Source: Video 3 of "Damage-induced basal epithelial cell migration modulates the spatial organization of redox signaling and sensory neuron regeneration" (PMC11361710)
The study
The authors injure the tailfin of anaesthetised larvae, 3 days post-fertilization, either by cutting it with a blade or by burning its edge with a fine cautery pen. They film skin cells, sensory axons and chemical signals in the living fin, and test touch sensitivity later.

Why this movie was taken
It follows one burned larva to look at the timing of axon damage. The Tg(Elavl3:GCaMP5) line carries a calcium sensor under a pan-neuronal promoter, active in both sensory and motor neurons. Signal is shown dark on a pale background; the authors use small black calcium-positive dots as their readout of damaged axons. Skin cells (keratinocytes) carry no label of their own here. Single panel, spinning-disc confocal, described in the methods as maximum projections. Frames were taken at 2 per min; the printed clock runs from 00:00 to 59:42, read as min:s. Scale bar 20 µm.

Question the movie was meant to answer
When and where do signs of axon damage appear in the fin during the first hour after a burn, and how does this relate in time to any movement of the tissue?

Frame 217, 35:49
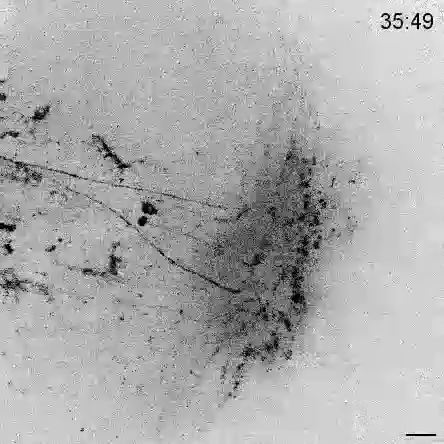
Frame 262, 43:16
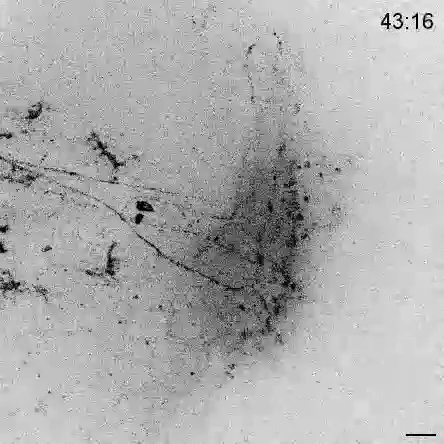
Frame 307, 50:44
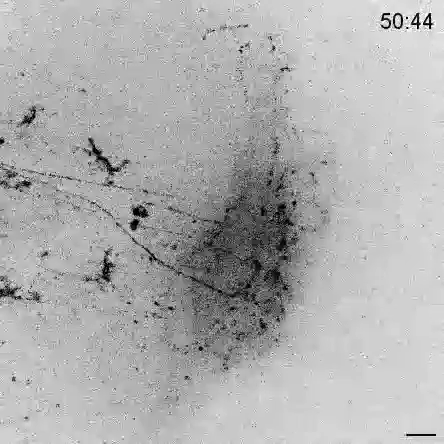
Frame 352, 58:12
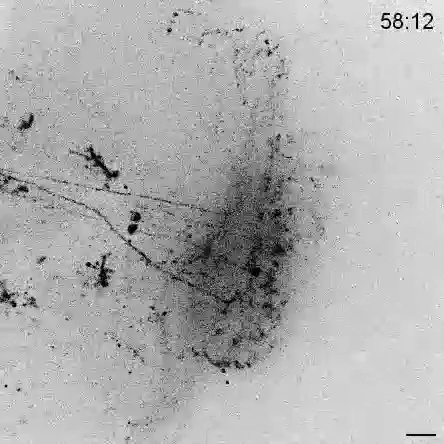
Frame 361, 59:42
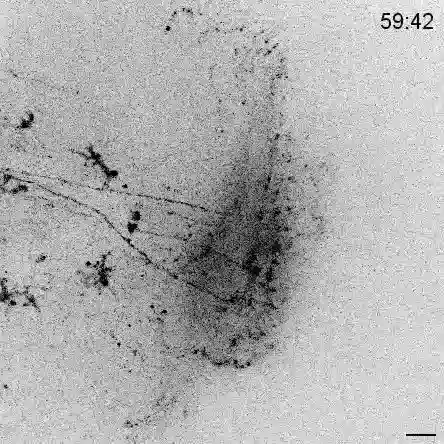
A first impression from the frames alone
Late neurites appear one branch at a time and together form an arch, as if one arbor fails piecewise. The first two hooked neurites appear at about 39-41 min, a crosswise segment near their far ends at about 47-48 min, and another hooked piece at about 54-56 min. By 57-59 min the pieces lie along one dotted arch. Each piece appears abruptly and then becomes more dotted. If they belong to one sensory arbor, calcium failure is jumping between neighbouring branches with several minutes' delay rather than running through the arbor as one wave. That would imply branch-level compartments or thresholds. The pieces could also belong to different neurons or enter the imaged depth in turn. Common ownership is inferred; order and placement are seen.

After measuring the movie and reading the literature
Burn-damaged skin nerve pieces light up one by one
In one burned fish fin, five short nerve pieces beyond the main damage lit up one after another over about 16 minutes, but the movie cannot show whether they belong to one nerve cell or to several neighbours.

A burn to the larval fin leaves a dense band of calcium-bright axon debris. Late in the first hour, thin curved neurites light up dorsal to it. The question was whether these are one sensory arbor failing branch by branch. That cannot be tested here: it needs a single-neuron structural label, and ownership is shown for none of the five pieces.

What is seen is a sequence. The file holds 121 true images 30 s apart. Five of five pieces brighten strongly, reaching half brightness at 38.8, 40.8, 48.3, 50.7 and 54.7 min. Two of five do so within 1.5 min. On full-quality images, searched with the same freedom as control paths, two of five (A, E) have no signal before onset that stands out from control paths, while B, C and D already carry weak signal. 'Appears abruptly from nothing' is therefore too strong for the group.

Is it calcium or depth? Trunk axon width and landmark sharpness stay steady. When D and E light up, neighbours already lit do not brighten (five of five comparisons); when B and C light up, they do (three of three). A local depth change is unlikely for D and E but open for B and C. The tissue slides about 5 um during 47-54 min, but two of five onsets inside that window is the number expected by chance, so pulling as a trigger is unsupported.

Other parts of the description are weaker. Beading over time is clear in one of five pieces (B). The arch is a row of staggered hooks 16-19 um apart; three of four gaps tested carry weak signal, but C and A are not joined. The fourth piece lies nearest the debris, so there is no simple outward wave.

The best reading is ordinary asynchronous secondary axon damage. The source paper shows one axon brightening and then beading over 30 min and loss of the signal without sensory neurons, and damage spreading over 6 h. It does not report the order of pieces; the author response images add nothing on timing. The nearest opened paper, on cut zebrafish lateral-line axons, already shows segments failing up to about 20 min apart; cultured sensory axons fail asynchronously, and spinal branches can die while a sister survives. What is left as new is the order and spacing in one fin.

Sparse labelling with a membrane marker plus the calcium sensor would decide: a shared parent, visible beforehand, supports branch-level failure; different parents refute it.

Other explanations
1. One sensory arbor failing branch by branch (first reader's reading). About 15%. For: pieces close together and similarly hooked; weak signal above null in 3 of 4 gaps tested between neighbours (E-C, A-D, B-A); faint bands run towards the same debris and trunk region. Against: no continuous signal C-A, offset hooks, separate bands. Skin territories of many sensory neurons overlap (established knowledge), so closeness says little.
2. Neurites already bright, or faintly visible, that move into the imaged depth or fold in plane. About 20%. For: weak earlier signal in B, C and D; neighbours brighten at B and C; Video 2 shows axons quickly changing shape. Against: neighbours do not brighten at D and E (5 of 5); B brightens within about 1 min along 37 um; trunk width and landmark sharpness are steady; stacks are maximum projections.
3. Compression or display. Under 5%. Against: 4 of 5 half-rises are off the full-quality images, and the pieces are strong on later full-quality images. Compression may still sharpen apparent onsets.
4. A single outward wave. Under 5% as sole cause. For: C and E are farther out and later. Against: D.
5. Moving cells or debris. Under 5%. Against: thin curved lines that keep their shape and drift with the tissue.

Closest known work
Nearest: PMC3780720 (opened in part). Cut lateral-line axons in zebrafish larvae: a segment can fragment synchronously, while onset elsewhere on the same axon lags by up to about 20 min. Same: segment-wise failure minutes apart in a larval sensory axon. Differs: laser cut, GFP not calcium, ownership known. Left as new: only the order and spacing of calcium onsets in five pieces in one burned fin.
PMC11361710 (source, opened): same movie and marker, one axon brightening then beading; no order among pieces.
PMC8612704 (opened in part): cultured mouse sensory axons; late calcium influx precedes fragmentation, timing varies strongly between axons. Differs: culture, cut axons.
PMC6588497 (opened in part): review, spinal sensory axons; an injured branch can be lost while its sister is spared. Differs: laser injury, days, no calcium.
PMC11341088 (opened): commentary on the source; no branch timing.
Seen only in search results: PMC9856751 (fly dendrites pruned by tearing), PMC6234026 (mouse motor units dismantled asynchronously).
Vargas et al. 2015, cited inside PMC8612704, was not returned by my search and was not read.

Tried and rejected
First null gave real paths tracking freedom that null paths lacked; rerun with equal freedom in a check, which kept the five onsets but showed weak earlier signal in B, C and D. Mechanical trigger by the tissue shift: 2 of 5 onsets against 2.0 expected, no link. Global focus: trunk width and sharpness steady. Local focus: rejected for D and E, not for B and C. Compression as sole cause: rejected. Puncta counts: dorsal count varies 22-64 with noise and was 45 at u70, before any piece; not used. Onset map: smeared by drift. Onset by thirds: too noisy for direction of spread. Gap means include bright ends, so the lower quartile was used. A after u99: tracker jumped, discarded. Videos 1 and 4 not opened: no neuronal label.

